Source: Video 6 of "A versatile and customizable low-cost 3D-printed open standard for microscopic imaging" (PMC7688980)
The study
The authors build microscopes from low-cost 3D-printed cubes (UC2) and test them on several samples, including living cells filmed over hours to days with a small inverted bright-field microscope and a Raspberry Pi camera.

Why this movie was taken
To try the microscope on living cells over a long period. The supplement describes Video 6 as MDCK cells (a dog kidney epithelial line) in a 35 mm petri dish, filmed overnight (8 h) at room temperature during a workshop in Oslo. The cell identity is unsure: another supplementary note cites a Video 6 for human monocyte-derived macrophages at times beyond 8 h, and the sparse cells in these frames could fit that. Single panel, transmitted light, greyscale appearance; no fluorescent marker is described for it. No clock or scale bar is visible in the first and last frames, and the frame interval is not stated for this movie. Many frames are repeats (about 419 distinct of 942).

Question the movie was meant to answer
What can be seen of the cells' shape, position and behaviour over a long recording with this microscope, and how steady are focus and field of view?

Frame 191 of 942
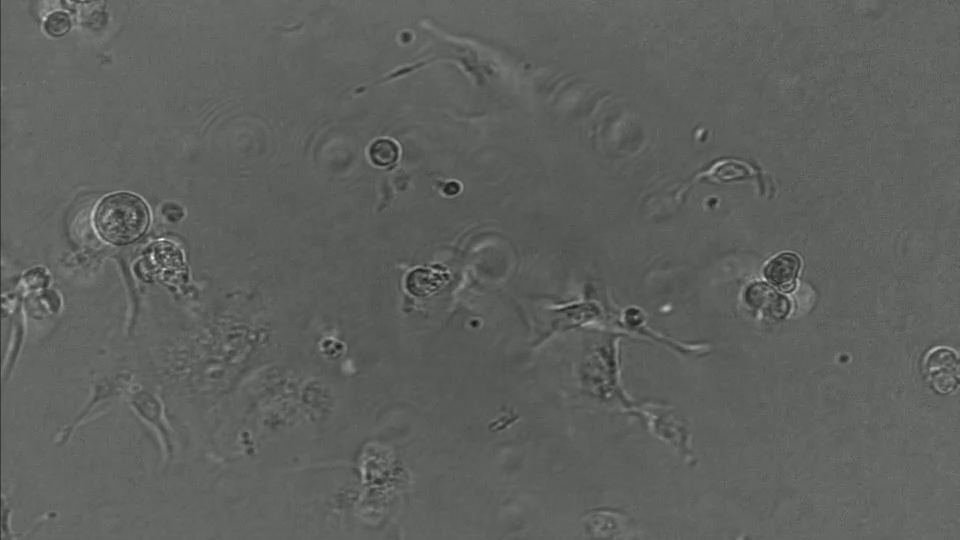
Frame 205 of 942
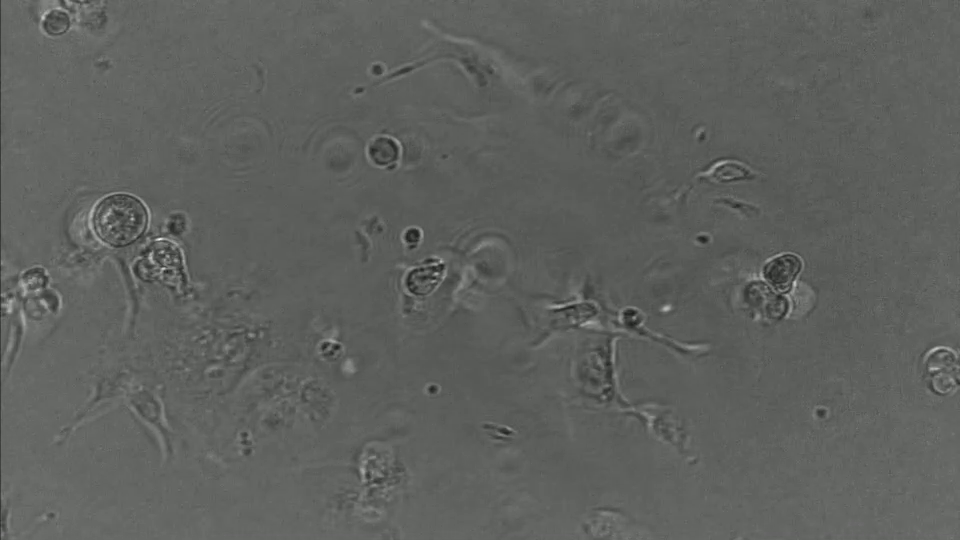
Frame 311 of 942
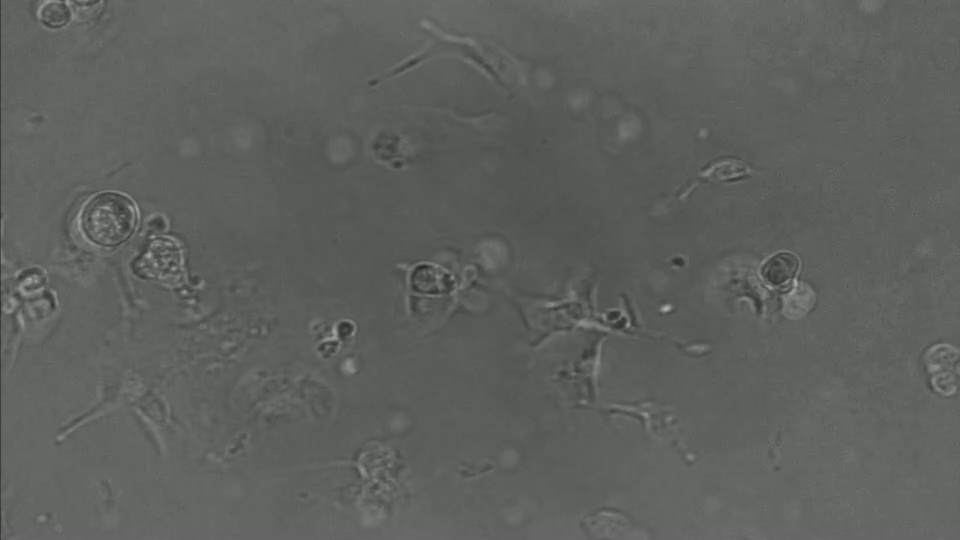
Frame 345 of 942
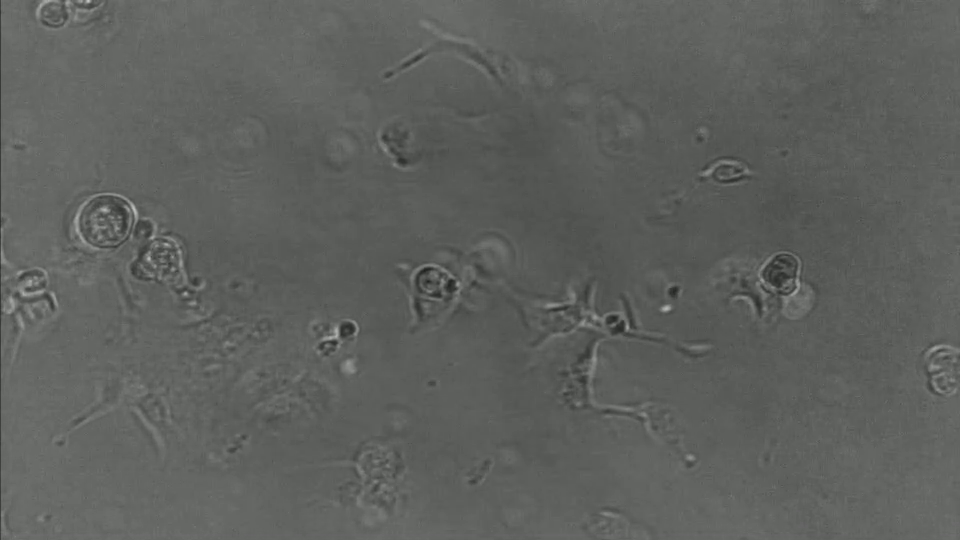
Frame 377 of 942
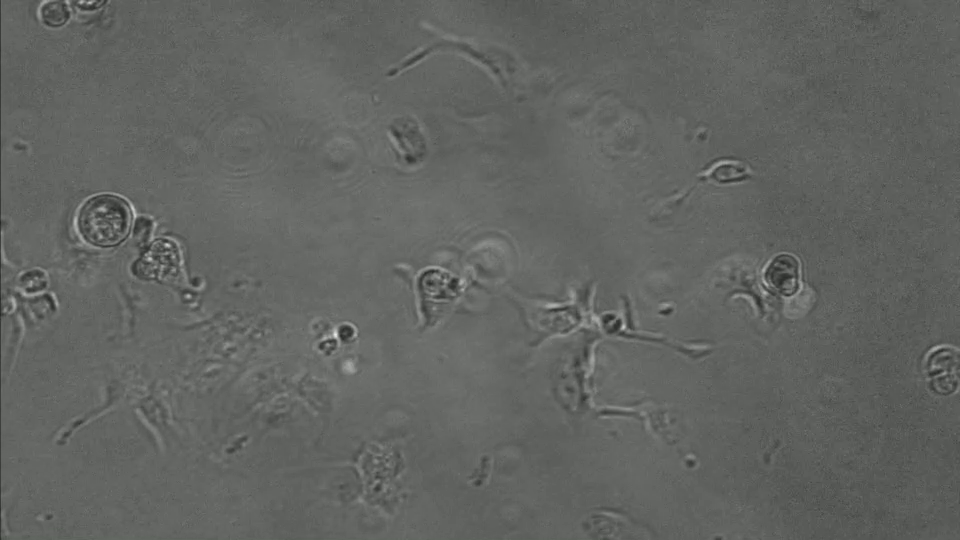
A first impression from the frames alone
Two cells approach each other along a thin strand, which may explain why the central cell moves against the others. Seen: a fine line runs from beside the vacuolated cell to the upper-left corner of the central cell. It is bent early and becomes nearly straight from about 390 onward. Over the same period the vacuolated cell shifts toward the central cell and the central cell's upper body shifts toward the vacuolated cell, so by eye their separation falls by about 40%. The notes record the two shifts but treat them as independent. Inference: the strand is a shared retraction fibre, a bridge left by an earlier division or a nanotube-like link under tension, and mutual pulling moves both cells. This would make the central cell's opposite direction a local mechanical effect rather than an exception to shared guidance. The strand passes close to an out-of-focus disc, so its attachment to the vacuolated cell is not fully resolved.

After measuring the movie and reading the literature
Two cells converge; mutual pulling is not supported
In one pair of cells that a fine strand seems to join, the gap shrinks by about a third, but the two cells move mostly at different times and a part of the central cell with no visible strand moves further the same way, so the film gives no support for the strand pulling them together.

In this bright-field film of sparse cells (captioned MDCK), a fine process leaves the upper-left corner of the branched central cell towards a vacuolated neighbour. The first reader proposed that the strand pulls both cells. This is 1 pair in 1 movie; 2 other movies were opened and do not test it. The strand cannot be cut, its force cannot be measured and its junction cannot be seen, so the mechanism is untested.

The approach is real: body-to-body distance falls from 144.9 px at frame 191 to 92.2 px at 941, or 36%. The process is in focus, but its last stretch is hidden by an out-of-focus disc. The change from bent to straight is not secure: the early 'line' is a wedge with two concave edges, and its look changes near frame 390 together with brightness and contrast.

Pulling predicts coupled motion. The vacuolated cell is fastest while the central compartment is nearly still (271-391); later the order reverses (511-631). Same-time approach speeds give r = -0.06 with separate drift references and about -0.57 with shared ones, while the same test finds the coupled parts of the central cell (r = 0.70). The lower compartment, with no visible strand to the neighbour, closes on it by 70 px against 53 px for the upper compartment. The vacuolated cell also nears 6 of 6 tracked points, so its movement is not special to the strand.

Several results went the other way. Vacuolated cell against lower compartment gives r = 0.47 with separate references, 0.63 with a 40-frame lag, though about zero with shared references. Vacuolated against upper gives 0.54 at the longest of 13 lags tried. The neck seems to stay put within about 1 px in x from frame 421 to 931, but the match along the strand is broad, and in the patch clear of the disc it is almost flat over 6 px, so some sliding is possible and attachment to the dish is only inferred.

My reading, about 65%, is that the central cell moves along its own process while the neighbour moves up separately and stops near the neck. One-sided, alternating or delayed pulling stays open.

The paper shows this experiment as a demonstration; Fig. 2i, Fig. 3, Supplementary Figs 1-2 and the searched text report no such approach. The nearest paper opened describes concave cell edges held between adhesion sites. Nothing here is clearly new.

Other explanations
1. Mutual pulling through a continuous strand (nanotube, division bridge, shared retraction fibre), about 12%. For: strand present, separation falls, some lagged correlations. Against: same-time speeds not positively coupled, opposite timing, lower compartment closes more. Not excluded: one-sided, alternating or delayed pulling.
2. The strand joins the cells but is only a passive contact or guide, about 18%. For: late images run up to the vacuolated cell's edge. Against: nothing decisive; the junction is hidden.
3. Drift or focus makes the approach, about 2%. Against: separation is measured between two bodies and falls by 53 px, while drift and parallax reach about 14 px. Focus and brightness may well account for the strand's changed look near frame 390.
Left over, about 3%: something else, such as one cell being two or a shared external cue.

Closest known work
Nearest opened: PMC8391736 (by keyword): concave contractile arcs spanning between adhesion sites. Same: wedge with concave edges early here. Differs: patterned substrates and gels, fluorescence, no cell pair.
PMC9030013 (opened by keyword): nanotubes between migrating mesothelioma cells, defined partly by not adhering to the substrate. Same: thin links between moving cells. Differs: adhesion and width cannot be judged here; the passages read do not report nanotubes drawing cells together.
PMC5455910 (opened by keyword): nanotubes hover on flat films and can be anchored on pillars. Differs: flat dish here.
PMC9730121 (not opened, abstract only): division bridges under tension.
Left as new: nothing that I can support; only this one pair's measured convergence. That cells move along their own protrusions is established knowledge.

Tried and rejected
X velocities with one shared tip reference (r = 0.33) share reference noise, so approach speeds with separate references were used. Discs as sole reference: parallax. Neck tracking before frame 251: scores 0.69-0.71 and a jump of 8-10 px. Corner match at frame 931 in a check (0.41 at -6 px on the strand axis) and a check (0.54 at -12,-5 px) differ because the first is confined to the strand axis. Upper unlinked cell by centroid: about +97 px in x from 191 to 941, coarse, shows only that a cell with no visible link also travels far.

